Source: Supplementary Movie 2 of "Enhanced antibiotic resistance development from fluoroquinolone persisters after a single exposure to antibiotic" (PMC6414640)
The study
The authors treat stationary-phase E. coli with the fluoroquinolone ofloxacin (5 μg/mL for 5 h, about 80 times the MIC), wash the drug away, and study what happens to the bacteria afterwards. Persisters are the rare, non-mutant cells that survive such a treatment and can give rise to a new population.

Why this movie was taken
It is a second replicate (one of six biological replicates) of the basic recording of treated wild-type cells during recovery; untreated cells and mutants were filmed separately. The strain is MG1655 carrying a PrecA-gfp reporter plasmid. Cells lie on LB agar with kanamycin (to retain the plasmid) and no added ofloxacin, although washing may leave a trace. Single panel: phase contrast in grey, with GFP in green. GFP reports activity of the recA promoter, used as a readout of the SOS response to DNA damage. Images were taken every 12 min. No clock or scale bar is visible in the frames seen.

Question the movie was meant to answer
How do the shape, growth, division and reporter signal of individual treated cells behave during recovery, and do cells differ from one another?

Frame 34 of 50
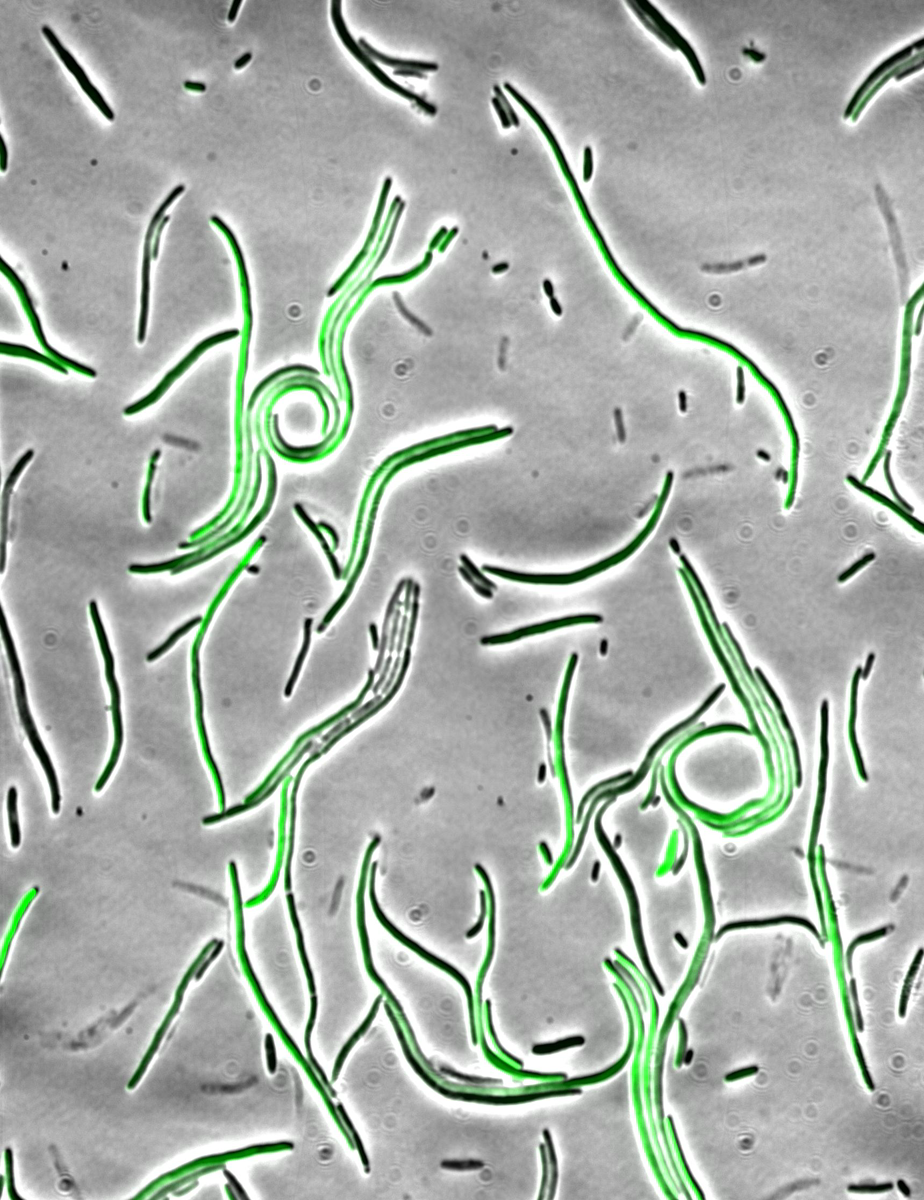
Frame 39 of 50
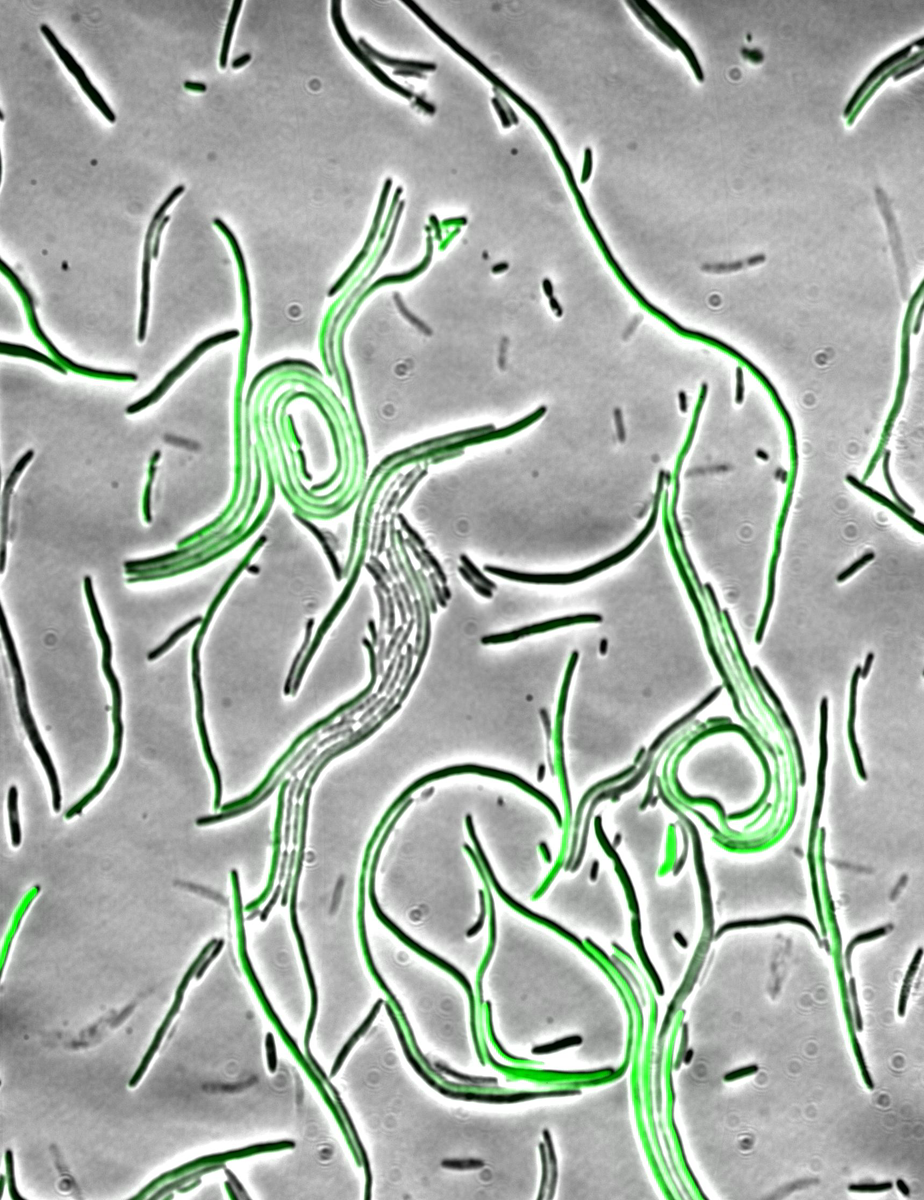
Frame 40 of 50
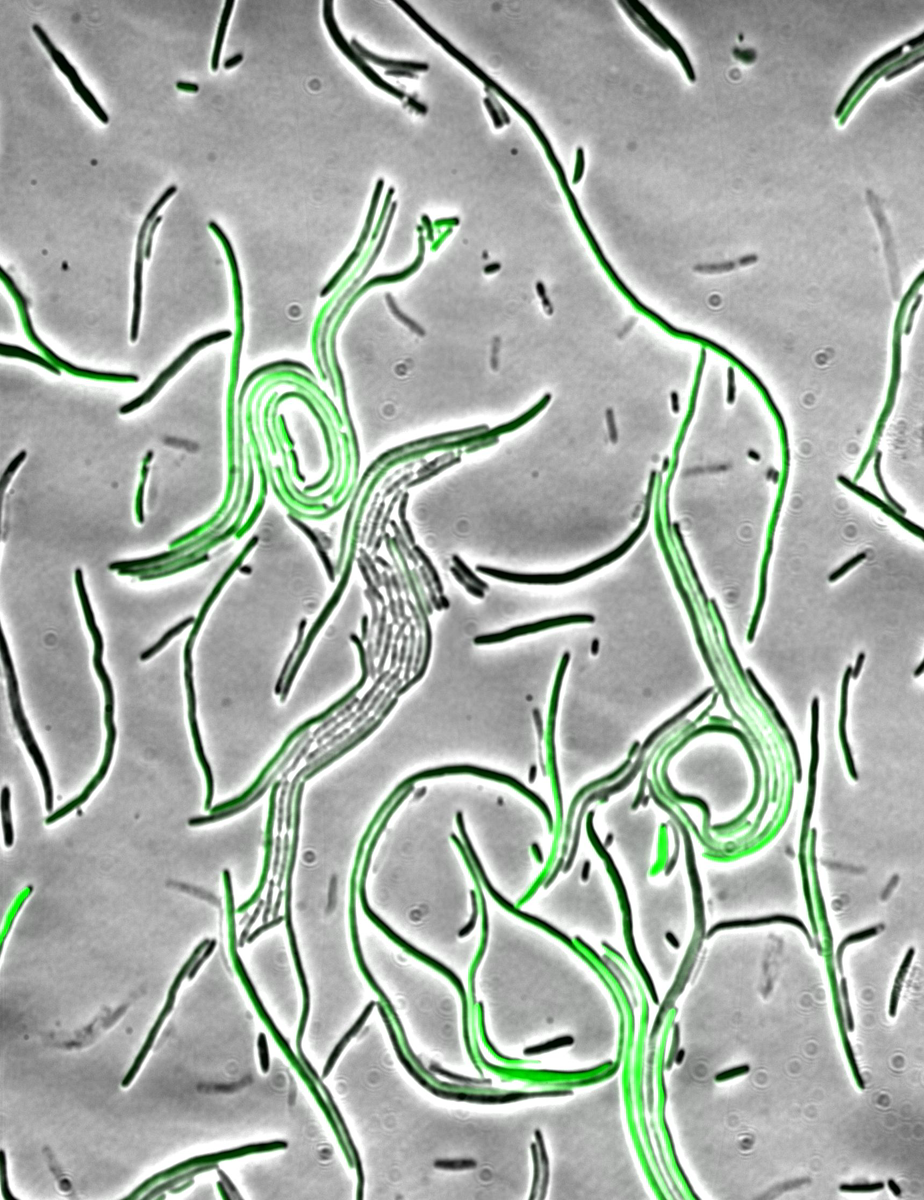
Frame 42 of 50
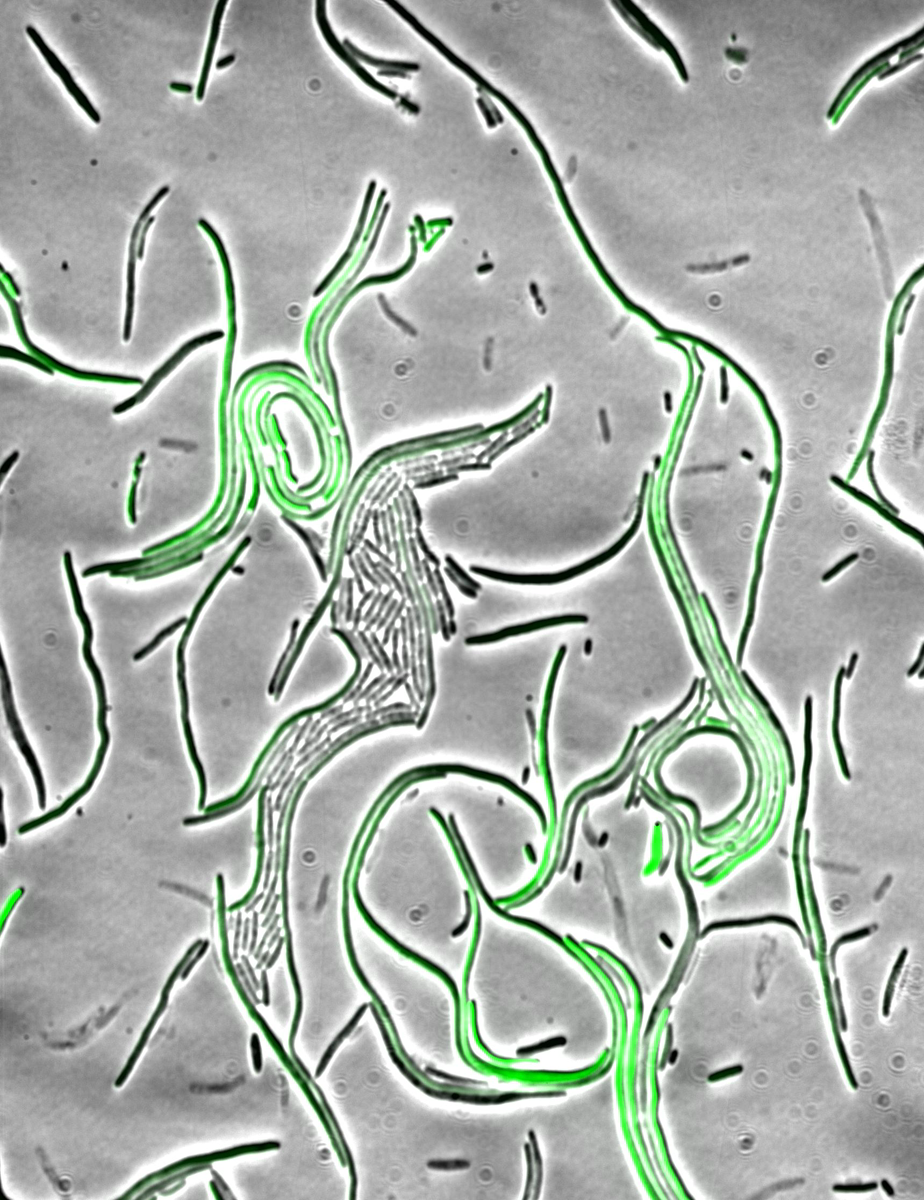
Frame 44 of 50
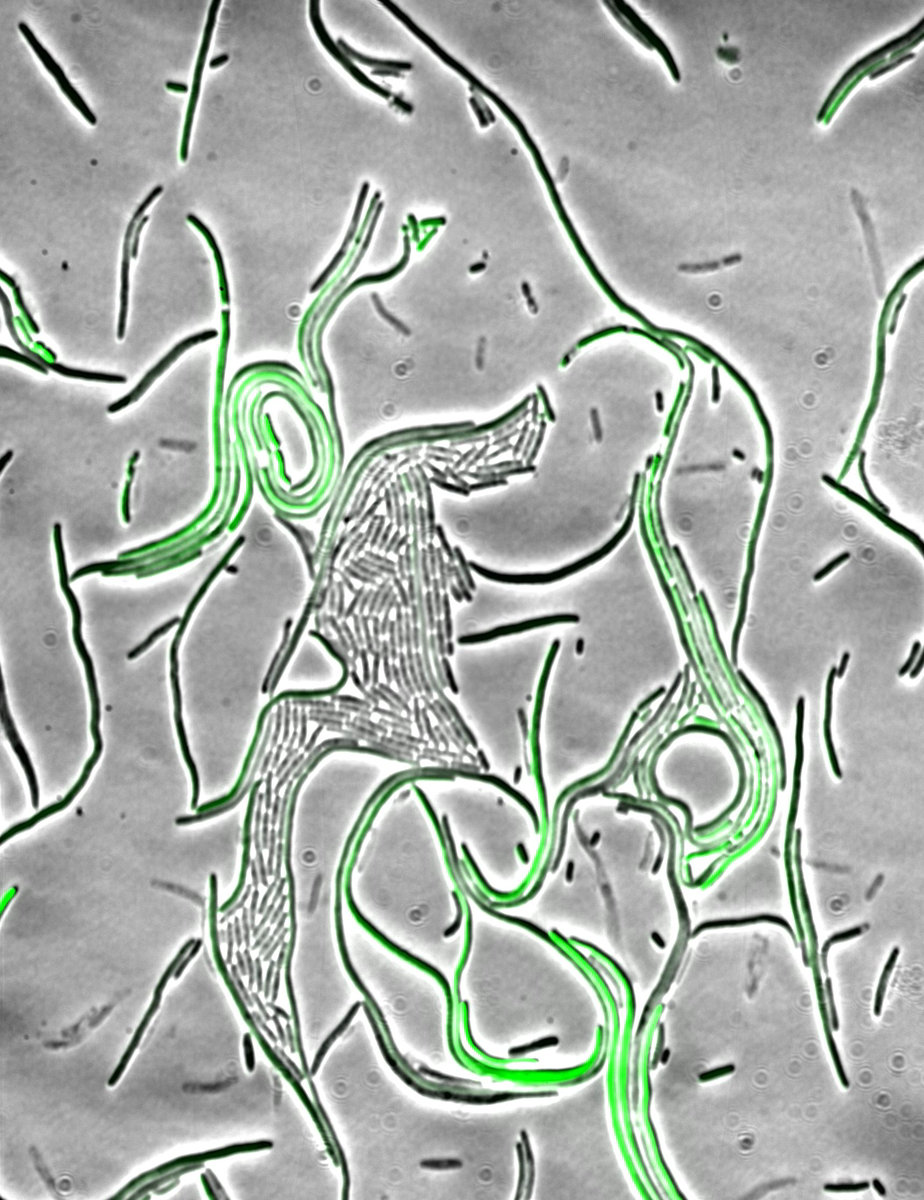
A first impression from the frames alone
Early division at a filament tip gives bright pieces that hardly multiply. This tip divides at about the same time as the main founder (pieces kink apart from about frames 32-36), but its small triangle of bright pieces looks almost unchanged to frame 50, while the main lineage fills much of the field. Regaining septation is thus separable from regaining proliferation. The pieces may lack an intact chromosome, or may still be under SOS (inference). Counting dividing filaments as recovered persisters would overcount.

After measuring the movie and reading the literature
Some pieces cut from filament ends stop growing
After ofloxacin, one very long E. coli cell cut three short rods and a tiny round body from its end, and none of the four visibly divided again in the remaining two hours or more of the movie, while the cell that made them faded; whether the pieces contain DNA was not tested.

The key tests of cause cannot be run: there is no DNA marker and nothing was filmed after frame 50. What follows is secure for one filament tip only.

The observation is real. A filament leaving the bundle above the upper-left coil is a smooth rod at frame 31, then cuts cells from its end: constrictions at frames 32, 34 and 36-37, and a small round body by frame 38. The founder of the main colony septates in the same period. From frame 38 none of the four pieces (4 of 4) visibly divides again. Rod areas show net change of about 5% or less, with scatter up to 12% in one rod. The round body measures larger at the end, 25 to 32 px2, which may be a change of shape or halo. The main colony roughly doubles every four frames by a crude mask.

The first reader did not describe the parent. Its limb falls from 111 to 14 display units of green between frames 31 and 47 and, by eye, stops extending by about frame 38. Early loss may be dilution, and general dimming may contribute; the later loss fits the source's account of non-persisters, which stop growing, lose fluorescence and seem to lose contents. The simplest account is a failed recovery with a few terminal divisions on the way. The pieces then look bright because they are sealed off from the fading parent (inference). Their green per pixel first rises, to frame 40, so some SOS expression may have continued.

Repeats are suggestive, not firm. Two coil-centre pieces grow slowly, 18-21% in area over 8 intervals, without a clear division to frame 47. One bright piece in Movie 1 holds its length for five intervals, but its origin is uncertain. At the left edge four short bright pieces form by frame 46 beside multiplying cells and look static for only 48 min, by eye. No denominator was counted, so no frequency is claimed.

The wider claim is partly supported. In this filament, septation and proliferation come apart. But the paper says 'many' daughters continue, and the authors required normal, SOS-free progeny for the 12 incompletely filmed persisters, so its counts are not shown to be inflated. The images of Supplementary Figs 2-4 could not be viewed. The nearest paper opened describes repeated tip budding in sub-MIC ciprofloxacin and leaves open whether every bud has a chromosome; persister filaments giving normal progeny are also known. What remains is a modest new case: non-dividing end pieces at one filament after a lethal dose.

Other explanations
(a) Pieces lack a chromosome, or have only a fragment (about 45%; a form of the best explanation, not exclusive of it). For: abnormal mid-cell nucleoids in the source's DAPI description and a minicell-like body. Against or untested: no DNA marker; the GFP rise needs continued expression or maturation, which plasmid could support, so it does not decide.
(b) DNA present but still under SOS or lethal damage (about 35%; also compatible with the best explanation). For: GFP per pixel in the pieces rises from 72 to 92 without clear growth (mask content changes). Against: it falls from about frame 41.
(c) Slow, would regrow after frame 50 (about 15%). The coil-centre pieces' slow growth and the round body's final size speak for it.
(d) Crowding or nutrient shortage (under 5%): the tip is at an open edge and a crowded colony keeps growing.
(e) Breakage instead of division (about 5%): gradual constrictions and rounded dark ends argue against it.
(f) Drift, overlap or display artefact (under 2%): two thresholds after alignment agree.

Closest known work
Nearest opened: PMC9839882 (passages). E. coli filaments in sub-MIC ciprofloxacin bud repeatedly, predominantly at tips; short daughters can divide normally; the authors say it is unclear whether all buds contain a chromosome. Same: serial terminal division of fluoroquinolone filaments. Left as new: after a lethal dose and drug removal, one tip's pieces that do not go on dividing.
PMC12074638 (opened, passages): after ciprofloxacin removal, persister filaments divide into normal growing progeny. Differs: no arrested end pieces in the passages read.
PMC6414640 (source, opened): septation and death of non-persisters; arrested daughters not followed.
PMC4396457, PMC7376268 (not opened; openings): DNA-less cells when division and chromosome replication are uncoupled.
Bos et al. 2015: known only through the source's summary; guessed id unavailable. Goormaghtigh and Van Melderen 2019: guessed id unavailable.

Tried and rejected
Colony area by texture merges with dead filaments and bundles; rough comparison only. Motion energy is contaminated by stage jumps and moving neighbours and does not show bundle arrest. GFP boxes on other filaments are partly contaminated by neighbours and drift. Coil-centre pieces: the first version of this report quoted only frames 41-47; from frame 39 they grow 10-13% in length and 18-21% in area, so they are not unchanged. The frame 50 segmentation splits the lower piece; halo or a real constriction cannot be told apart. Left-edge pieces were not measured, and lineage membership is inferred from adjacency. Parent length not traceable in the bundle. Tests not run: DNA content, later regrowth, tracking of single proliferating daughters by the same segmentation, census of end divisions. Mutant movies not opened (described as lacking considerable filamentation).

